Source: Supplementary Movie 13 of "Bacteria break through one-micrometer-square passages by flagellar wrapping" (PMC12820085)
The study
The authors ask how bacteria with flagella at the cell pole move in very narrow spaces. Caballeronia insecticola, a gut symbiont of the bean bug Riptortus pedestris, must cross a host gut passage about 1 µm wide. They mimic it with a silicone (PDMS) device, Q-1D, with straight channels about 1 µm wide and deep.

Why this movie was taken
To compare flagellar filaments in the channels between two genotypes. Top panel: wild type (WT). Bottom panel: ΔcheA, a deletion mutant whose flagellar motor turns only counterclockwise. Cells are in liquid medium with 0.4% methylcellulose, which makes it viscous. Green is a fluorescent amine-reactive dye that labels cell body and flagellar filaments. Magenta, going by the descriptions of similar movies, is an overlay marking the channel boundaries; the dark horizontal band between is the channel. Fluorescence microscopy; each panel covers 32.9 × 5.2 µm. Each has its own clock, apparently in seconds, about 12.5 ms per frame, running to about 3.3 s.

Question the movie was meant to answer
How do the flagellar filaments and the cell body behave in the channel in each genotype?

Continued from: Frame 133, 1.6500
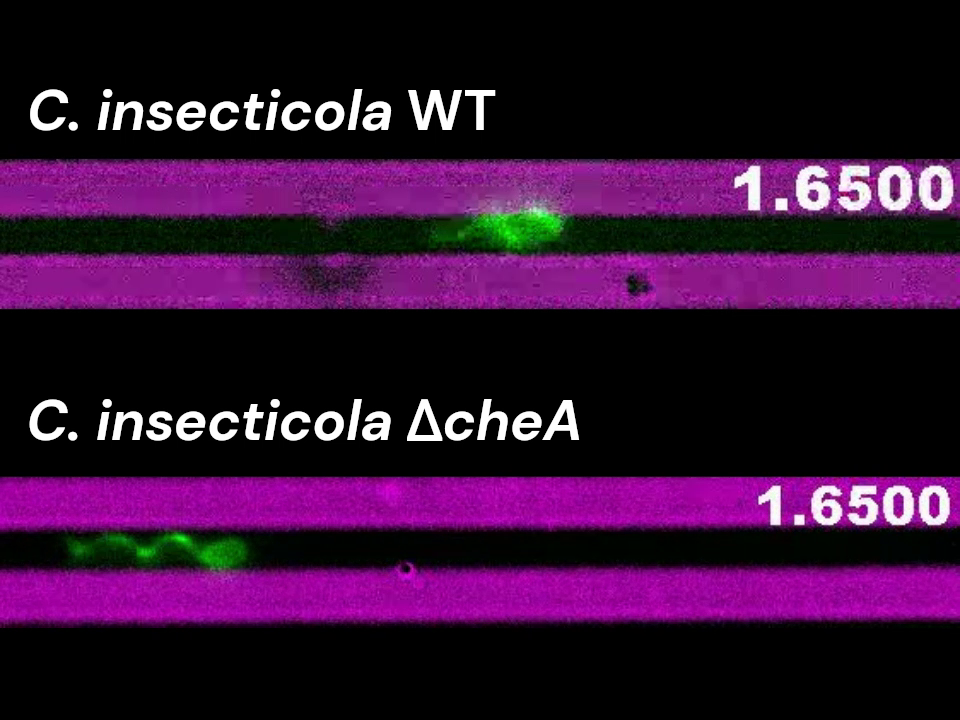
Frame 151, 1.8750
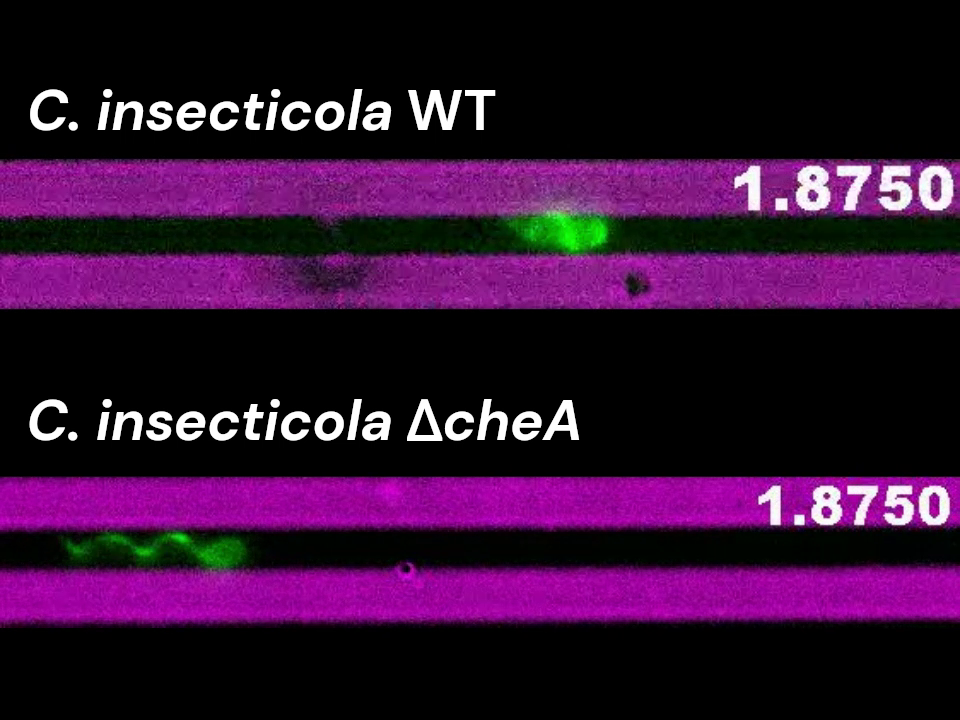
The wild-type cell keeps screwing forward without a stop or reversal, its front gaining about 1.5 µm in 0.225 s, or 6–7 µm/s, at the lower end of its range. Its label reverses slant: the leading end starts nearer one wall and finishes nearer the opposite one, while the rear brightens along the first wall. Both turning wrapped filaments and wobble of a tilted, counter-rotating body would do this. Midway, the trailing strand sharpens into a curved line that joins the bright edge of the body, then blurs away. This apparent continuity is the clearest sign so far that the strand is the free end of filaments lying along the body, though the flagellated pole remains unresolved.

The ΔcheA cell makes no measurable advance. Its trailing helix passes twice through crossed strands and twice recovers a clean wave, so it makes about two turns, slower than just before. This panel records a new image only every 25 ms, so each crossed-strand view is probably a fast part of the turn smeared within one exposure, rather than real bundle separation.

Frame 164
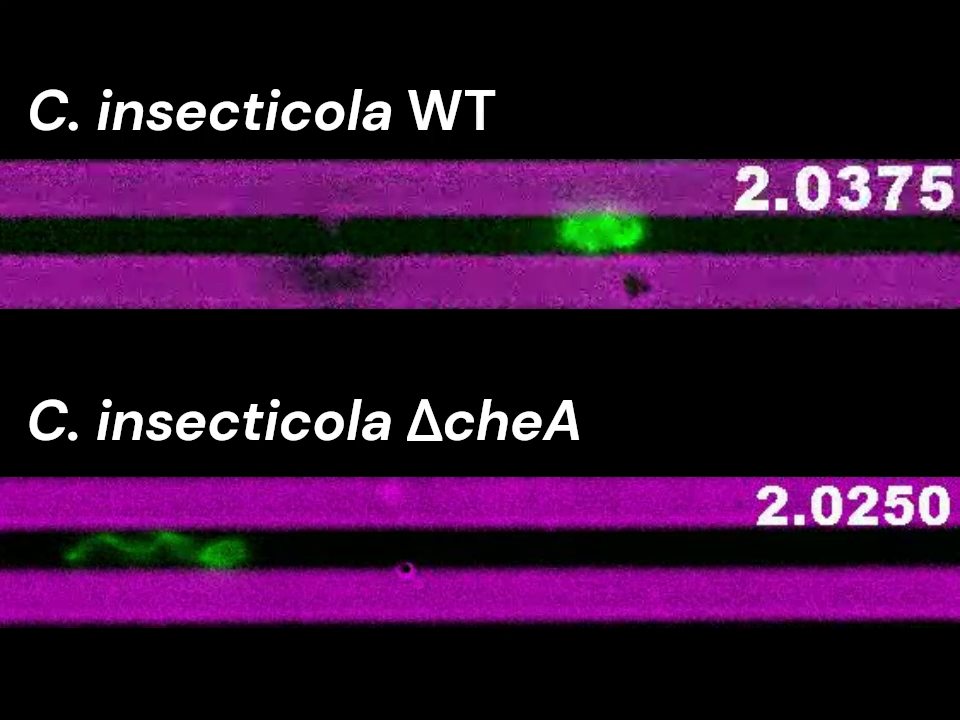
The wild-type cell keeps screwing forward without a stop or reversal: its front gains about 1.2 µm in 0.16 s, roughly 8 µm/s, slightly slower at first than later. The slanted, tapered label shortens into a compact, fairly level shape filling most of the channel width, with bright patches still shifting inside it. The protruding filament ends are no longer distinct behind the body. They probably lie blurred or out of focus, though closer wrapping could also hide them. Because speed holds either way, a visible trailing strand does not seem necessary for propulsion, but hidden ends could still contribute.

The ΔcheA body and filament tips stay in place within measurement error. Its trailing helix blurs into crossed strands, recovers a clean wave, then ends flatter, with crests displaced about 0.5 µm away from the body. While the wave is sharp its crests drift outward in small steps from image to image, the direction expected of a helix pushing from behind. Its motors thus probably still rotate a helix that slips through the fluid without moving the cell.

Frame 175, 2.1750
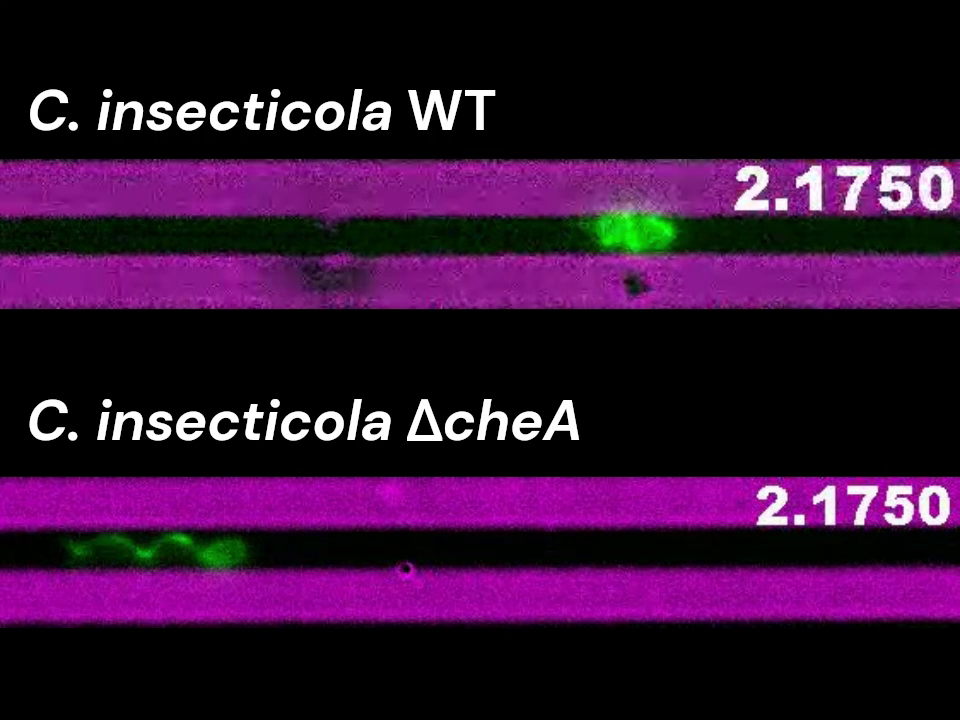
The wild-type cell keeps screwing forward without a stop or reversal, its front gaining about 1.1 µm in 0.14 s, roughly 8 µm/s. Any slowing in the last frame is within measurement error. Its label starts as a compact, fairly even shape and resolves into steep bright bands separated by dimmer gaps, the front one curving around the leading end. Body length stays near 2.8 µm while these bands change, so the pattern probably reflects filaments turning around the surface rather than the cell deforming. The filament ends remain indistinct behind the body. With speed maintained, this again suggests that a visible trailing strand is not needed, although blurred or out-of-focus ends could still be pushing.

The ΔcheA body and filament tips do not measurably advance. The trailing helix blurs into crossed strands, returns to a clean wave, blurs again and recovers, with no folding toward the body. The flatter wave noted last was therefore a passing phase, not lasting collapse, and the motors probably continue turning with little net propulsion.

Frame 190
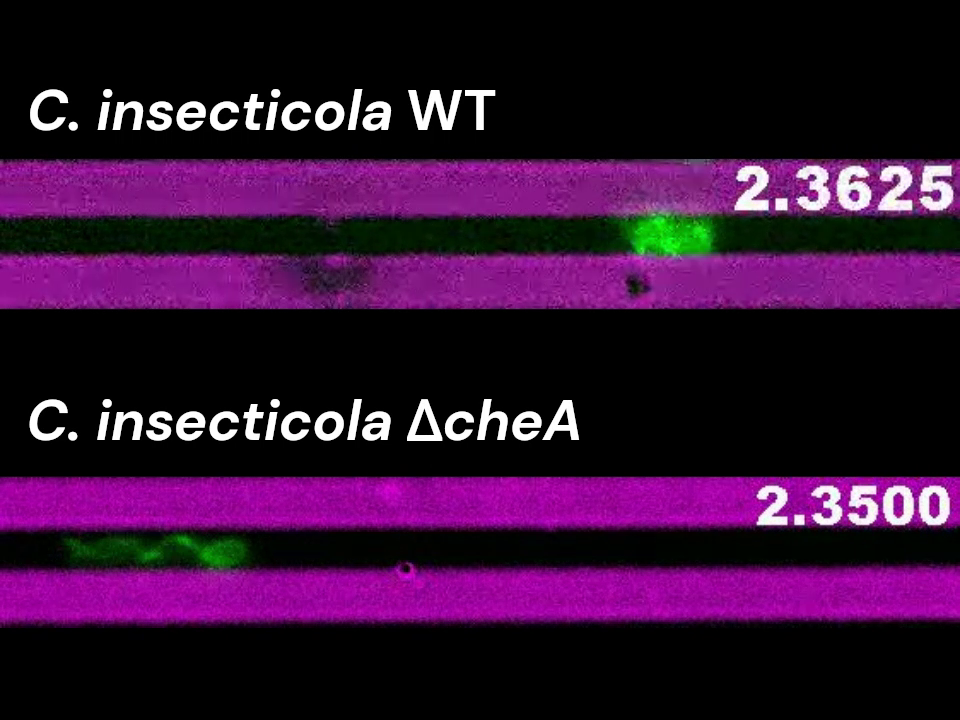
The wild-type cell keeps screwing forward without a stop or reversal, its front gaining about 1.3 µm in 0.19 s, roughly 7 µm/s. Its label slants from one wall at the rear to the other at the front, levels out, slants the same way again, then ends nearly level and patchy. This return to one slant while the cell advances suits wrapped filaments passing repeatedly through similar phases. A tilted body rolling against them would look alike. The filament ends still cannot be resolved behind the body, again without loss of speed.

The ΔcheA body makes no measurable advance. Its helix blurs twice, about 0.1 s apart, with clean waves between, and ends with its inner turn clear but its outer part doubled. Similar phases at fairly regular spacing favour one rotating helix, about 10 turns per second, over filaments randomly splaying apart. The turning is uneven, however: the wave stays sharp and creeps outward for most of a turn, then swings through the rest in one or two images. The motors therefore probably run on, and the deficit lies in turning rotation into travel.

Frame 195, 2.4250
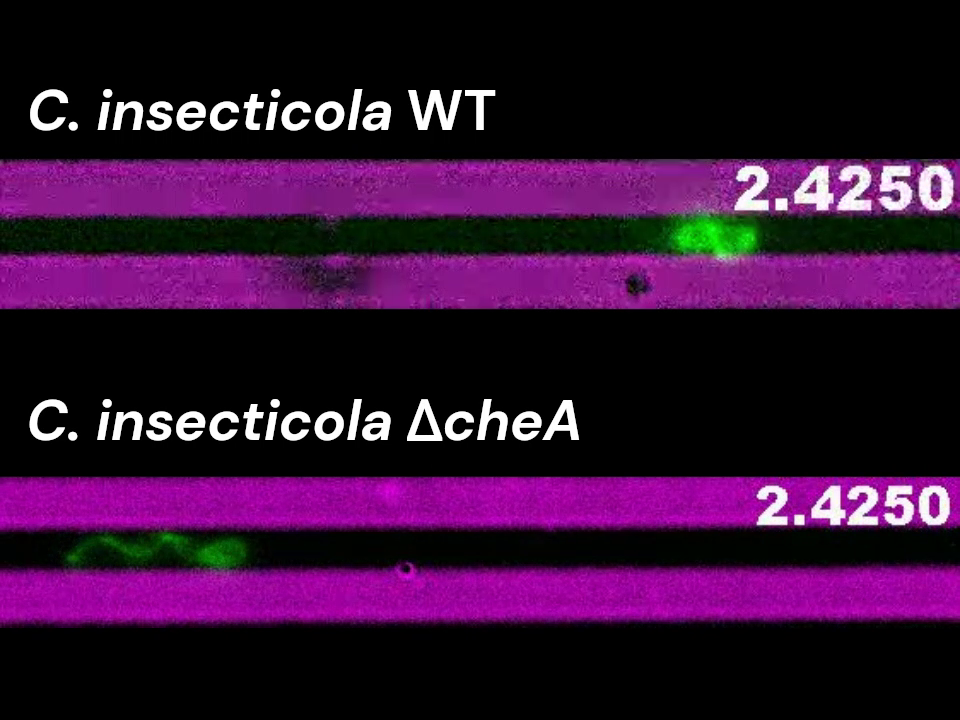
The wild-type cell probably keeps swimming in the same wrapped form, but its speed cannot be read across the whole interval. Its front first gains about 0.3 µm in 0.04 s, roughly 8 µm/s. The entire body then appears some 1.1 µm further on in a single 12.5 ms step, near 90 µm/s, and barely moves in the next. Such a lurch, about ten times its usual pace, more likely reflects missing frames, about 0.14 s of swimming, than a burst of motor power, although the clock runs on evenly and sudden release from wall contact cannot be strictly excluded. Label slants from one wall to the other before the step, then forms a bright rear lobe and a curved front band, consistent with wrapped filaments at a different phase.

The ΔcheA body does not measurably advance. Its doubled helix resolves into a clean two-turn wave whose crests then creep outward by only about a twentieth of a turn per image. This is the same slow part of the turn in which the helix has lingered before, so the motor is probably straining against resistance there rather than paused, although a near-halt this brief cannot be told from a pause.

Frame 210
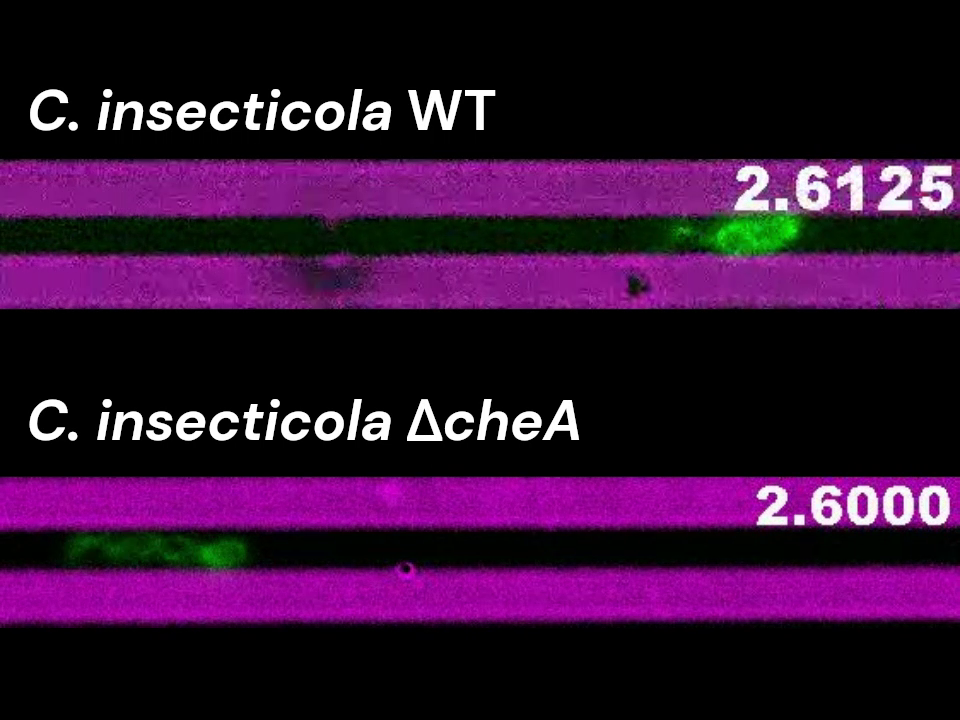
The wild-type cell slows sharply as its wrapped filaments almost stop turning. After another single-frame step of about 0.5 µm, which again probably reflects missing frames, its front advances at about 7 µm/s and then at about 4 µm/s, coming nearly to rest by the end without reversing. Bands that had been crossing the body many times a second now barely shift between frames. A curved strand about 1.4 µm long sharpens behind the body and keeps nearly the same shape for about 0.1 s. At its clearest it runs unbroken from its free tip onto a bright arc over the rear half of the body, so the trailing strand is almost certainly the end of filaments wrapped around the cell. Slower rotation thus accompanies both the lost speed and the reduced blur; whether motor drive fell or load rose cannot be told.

The ΔcheA body does not measurably advance. Its trailing helix blurs into crossed strands, returns to a clean wave that creeps outward for about 0.1 s, then blurs again. Rotation has therefore not stopped, but it lingers longer at its favoured phase and still brings little net propulsion.

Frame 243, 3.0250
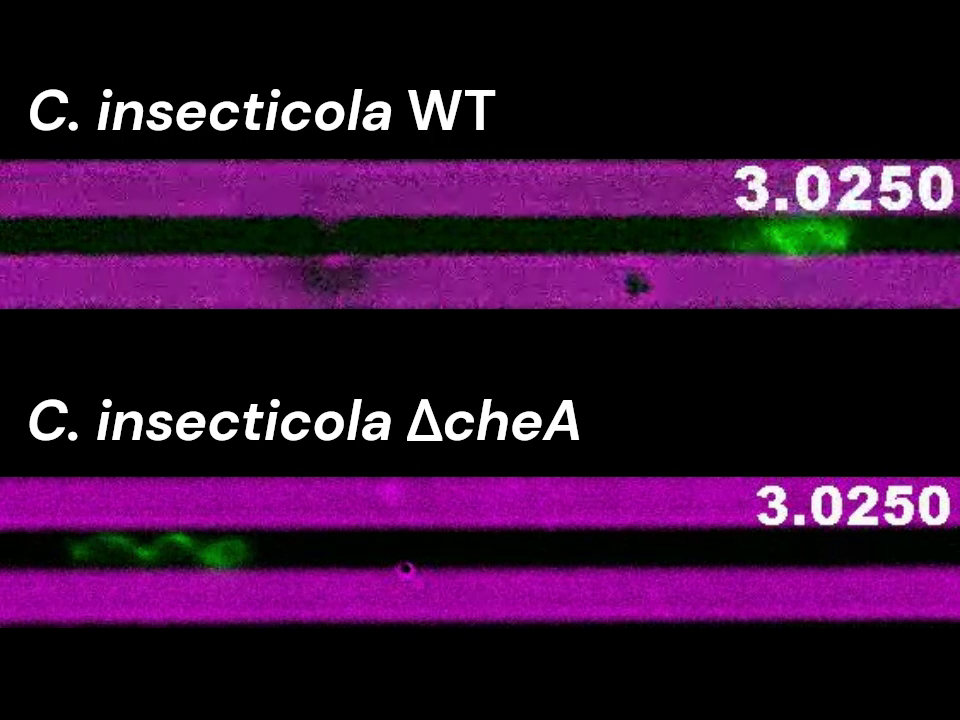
The wild-type cell makes its first clear stop, lasting about 0.2 s, and its filaments rearrange before it goes on in the same direction. While the front holds its place, apart from slipping back about 0.2 µm, the rearward wave over the body ceases and the trailing strand is drawn forward, its tip moving 0.6–1 µm toward the body in about 0.1 s. A short strand then pokes out at the leading pole, and bright label gathers there. From that pole a bright band runs rearward over the body as movement resumes, and the front speeds up from about 4 to 6 and finally 10 µm/s while the bands quicken to about 14 per second. A brief motor reversal that began to loosen the wrap, then reverted, would do this, and would put the flagellated pole in front; a motor pause with elastic recoil or snagging on the wall is also possible. The cell never fully unwraps or swims backward.

The ΔcheA body does not measurably advance. Its helix turns four or five times, lingering at the clean two-turn wave, and always trails, so the motors keep turning. Unlike the wild type's stop, its lack of travel persists.

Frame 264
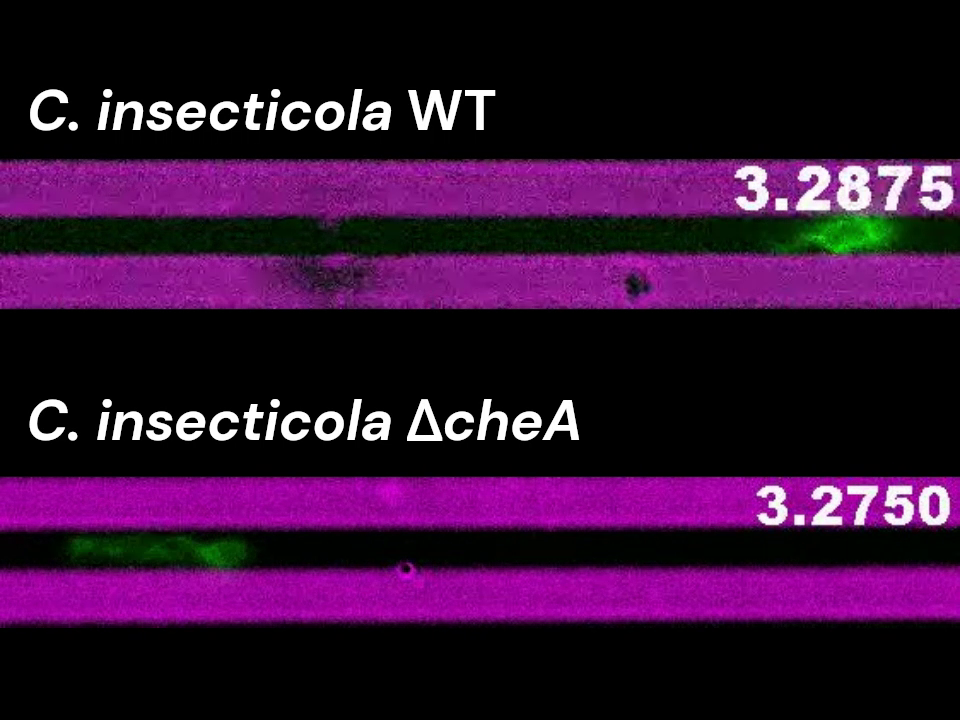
The wild-type cell slows again while staying compact and pointing the same way. Its front advances at about 8 µm/s for the first 0.09 s, then at 4–6 µm/s, and nearly stops in the last 0.04 s, gaining about 1.5 µm in all. The bands running rearward over the body fall from about 16 to about 8 per second over the same time, so slower rotation of the wrapped filaments goes with the lost speed. The trailing strand also grows out of the haze into a short, thin line near one wall, as less blurred filament ends would. A weaker motor or a greater load could each slow the rotation. The filaments remain wrapped and turning.

The ΔcheA body does not measurably advance. Its helix alternates between blurred strands and clean waves, always trailing. Over the whole movie the wild type travels roughly 25 µm and the mutant about 1.3 µm, so in this pair wrapping goes with effective travel; one cell per genotype cannot prove it is the cause.

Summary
*C. insecticola* turns helical polar filaments with rotary motors, and their arrangement seems to decide how well rotation becomes travel in the channel. From 0 to 3.29 s the wild-type cell kept its filaments largely along its body and advanced about 25 µm, at about 8 µm/s for most of that time. Oblique bands about 1.6 µm apart ran rearward over the body at about 15–25 per second, and speed rose and fell with that rate. Steps of 1.1 and 0.5 µm near 2.4 s probably reflect missing frames. The cell slowed near 2.55 s and stopped for about 0.2 s while the trailing strand was drawn forward and label gathered at the leading pole. It resumed in the same direction and slowed again near 3.25 s. I saw no complete unwrapping and no backward swimming.

The ΔcheA cell kept a two-turn helix trailing behind its body. The helix turned about 10 times a second at the least, unevenly, lingering at one phase and swinging quickly through the rest. Body and filament tips both advanced about 1.3 µm, about 1.2 µm of it before 1.13 s (about 1 µm/s), then virtually stayed put.

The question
Wild-type filaments appear wrapped around a body that travels steadily, with their ends trailing behind (0.0000, 1.4375); near 2.56 s the strand runs unbroken onto the body. ΔcheA filaments extend behind the body as an open helix (0.0000, 1.4250) and cycle through the same phases (0.8500, 2.3500), while the body creeps and then stops. Per apparent turn, the wild type gains about 0.4 µm in steady swimming, the mutant about 0.1 µm early and almost nothing later. The movie answers clearly for the difference in filament arrangement and travel, but only partly for mechanism. Rotation rates are apparent ones, since whole turns could hide between images, and clockwise and counterclockwise cannot be told apart. The wild type's flagellated pole is only inferred. One cell per genotype, with no wrapped ΔcheA or unwrapped wild-type cell, cannot show that wrapping causes the faster travel.

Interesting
First, the ΔcheA helix sticks at one phase in each turn, and the cell stops creeping after about 1.1 s although the helix keeps turning. The filament or body may press on a wall. The uneven rotation and the displacement are well supported, the cause is a guess. Tracking many mutants in channels of graded width, at higher frame rates, would test it.

Second, the wild-type stop looks like a brief, incomplete unwrapping: the rear strand retracts, label gathers at the leading pole, then a band runs rearward as the cell restarts. A short motor reversal would explain it and would place the flagellated pole in front. High confidence in the sequence, low in the cause. Kilohertz imaging of filament rotation in cells with a marked pole would test it.

Third, the compact wild-type label is about 2.8 µm long, the ΔcheA body only about 1.6 µm. The cells may differ in length, or wrapped filaments may extend the apparent body. If the mutant is truly shorter, extra body length does not explain its poor travel. Low confidence; separate membrane and filament labels in length-matched cells would test it.

